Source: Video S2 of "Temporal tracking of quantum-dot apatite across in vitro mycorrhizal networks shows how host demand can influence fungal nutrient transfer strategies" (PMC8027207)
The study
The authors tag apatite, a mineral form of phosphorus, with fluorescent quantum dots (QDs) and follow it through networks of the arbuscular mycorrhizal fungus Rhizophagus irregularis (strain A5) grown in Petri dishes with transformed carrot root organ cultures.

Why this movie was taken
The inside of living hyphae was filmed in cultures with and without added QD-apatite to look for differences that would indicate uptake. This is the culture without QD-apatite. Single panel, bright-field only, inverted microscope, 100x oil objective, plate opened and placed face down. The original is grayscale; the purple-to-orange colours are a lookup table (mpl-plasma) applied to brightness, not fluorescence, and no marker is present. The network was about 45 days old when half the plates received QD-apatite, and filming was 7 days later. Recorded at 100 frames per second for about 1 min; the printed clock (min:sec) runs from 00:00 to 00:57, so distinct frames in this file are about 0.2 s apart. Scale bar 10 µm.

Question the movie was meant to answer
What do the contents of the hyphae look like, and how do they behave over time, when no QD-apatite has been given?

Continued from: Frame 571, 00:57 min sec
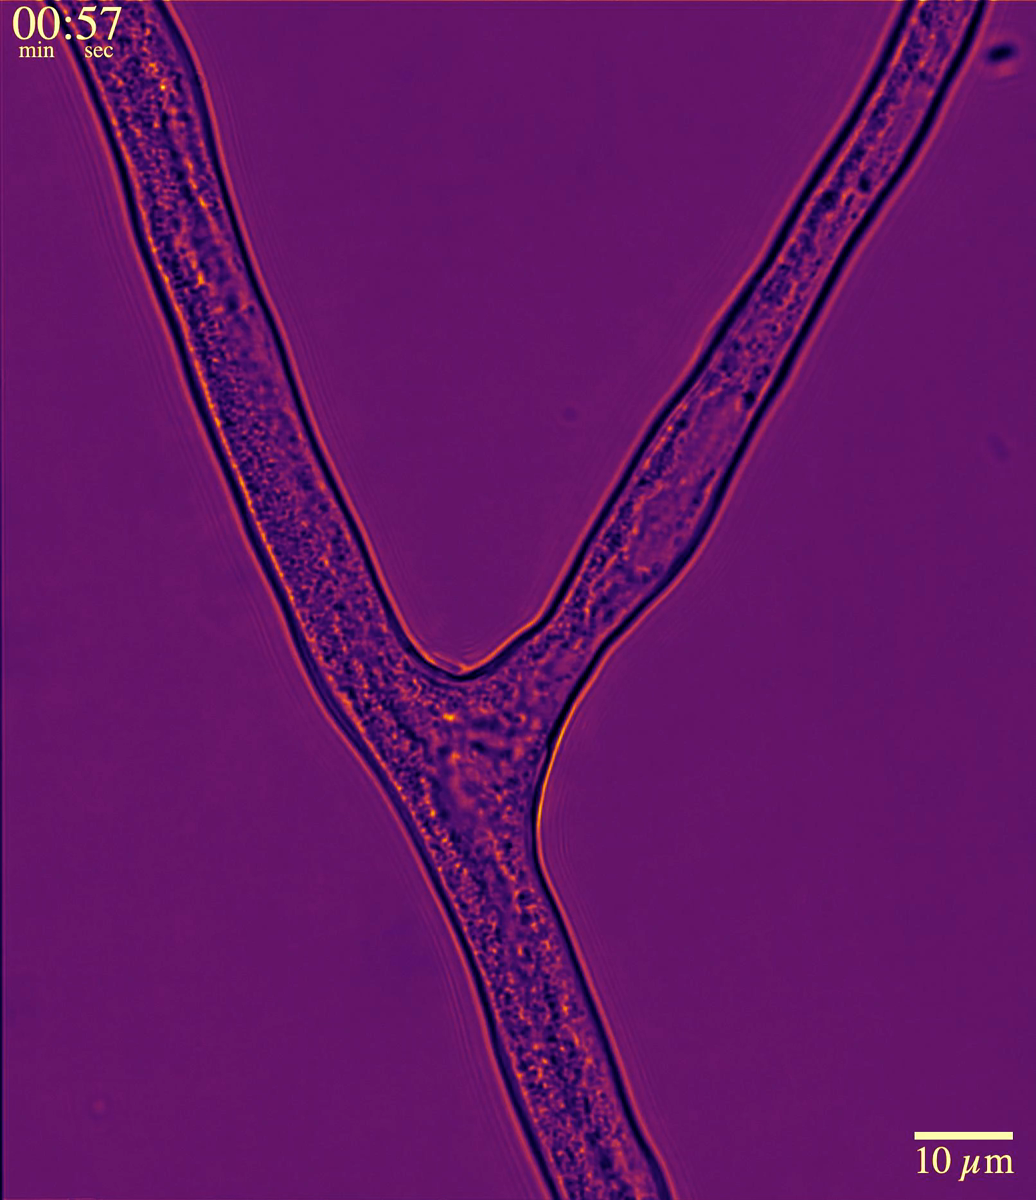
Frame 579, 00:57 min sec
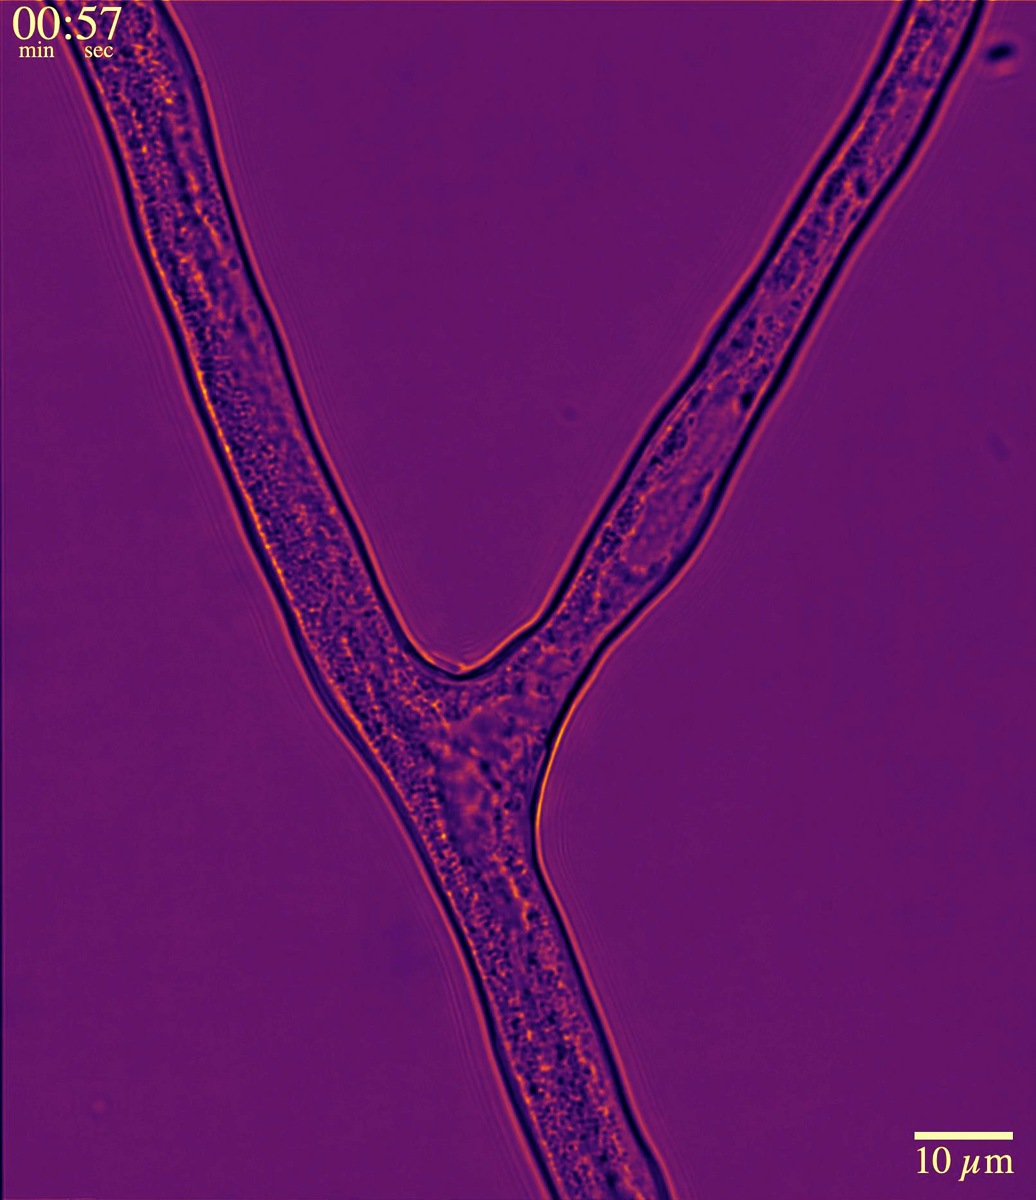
The streams persist to the last second. Granules in the left branch still head for the fork and continue into the trunk at 3.1–3.3 µm/s, while those along the right branch's inner side leave the fork at about 3 µm/s. Between these lanes, the refractile body below the crotch barely moves and then becomes less distinct as the dark streaks beside it give way to smoother cytoplasm with small dark granules. It may have left the focal plane; it lingered far longer than any granule in the lanes.

In the trunk, a thin refractile strand along the right-branch side slips about 1 µm away from the fork, and a small ring-shaped body just ahead of it travels the same way at about 2 µm/s. Both are probably cargo drawn out between the core and the faster flow.

In the right branch, two dark bodies near the outer wall, one at the clear region's upper end and one farther up, barely move while granules along the inner flank rush past. The outer lane is nearly stalled here, at 0.2 µm/s or less. Even over less than a second, neighbouring contents in one untreated tube behave differently.

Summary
This *Rhizophagus irregularis* junction is a living, apparently undivided tube whose cytoplasm streams throughout 00:00–00:57 while its walls stay fixed. The left branch delivers dense fine granules, probably lipid droplets, small vacuoles and mitochondria, toward the fork at 3.1–3.8 µm/s; one refractile cluster was followed for over 20 µm at 3.4 µm/s (00:16–00:23). The stream divides at the crotch. Its outer part continues into the trunk at 3.3–3.7 µm/s, and its inner part turns up the inner side of the right branch, away from the fork, at about 3–3.6 µm/s.

Traffic also runs the other way. The right branch's outer side creeps toward the fork at up to about 1 µm/s throughout. Small bodies move away from the fork along the left branch's inner wall, and some run toward it on the trunk's right-branch side, mostly before 00:24, when outgoing flow spreads to that side as well. Between the lanes, the fork's core drifts at less than 1 µm/s, alternates between coarse mottling and smoother cytoplasm, and is intermittently drawn into the trunk.

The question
The movie answers the question for this hypha. Without QD-apatite, the contents are crowded granules, coarse dark bodies, refractile bodies and clear regions, already mixed at 00:00. They stream continuously and in both directions at once, in lanes of very different speed, and arrive in changing batches: dark clumps cross the right branch's swelling, the fork's core clears (00:32) and mottles again (00:35). Dark or refractile inclusions alone therefore cannot demonstrate QD uptake. The paper's companion recording with QD-apatite shows round bodies, up to about 5 µm across, lined up along one hypha; no such row appears here.

Bright-field cannot identify any of these bodies. One junction filmed for a minute, on an opened plate, cannot show variation between hyphae, and the frames do not show which arm leads to the root. Any effect of QD-apatite requires comparing many treated and untreated hyphae.

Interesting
1. The fork holds a slow core where the stream divides. Junctions might delay and mix cargo before exporting it. I am confident of the speed difference and fairly confident of export into the trunk (00:37–00:42). Photoactivating a cytoplasmic dye in the core and timing its escape would test this.

2. Clear regions travel slowly down the right branch's outer side. The first left the swelling by about 00:30; coarse bodies followed; a second, some 18 µm long with a rounded lower border, filled it by 00:57. They could be deformable vacuoles or organelle-poor cytoplasm. My confidence in the movement is high, in the identity low. A vacuolar membrane dye with optical sectioning would test it, and DAPI polyphosphate staining could show whether they store phosphate.

3. Opposing streams share one 7–8 µm tube, as is usual in this strain (PMC11882455), yet one is several times slower. The fast lanes of all three arms sped up and slowed together, which fits a shared bulk flow, though uneven frame timing could mimic it. My confidence is low. Cytoskeletal inhibitors and altered pressure, with evenly timed tracking at several depths, would separate the driving forces.

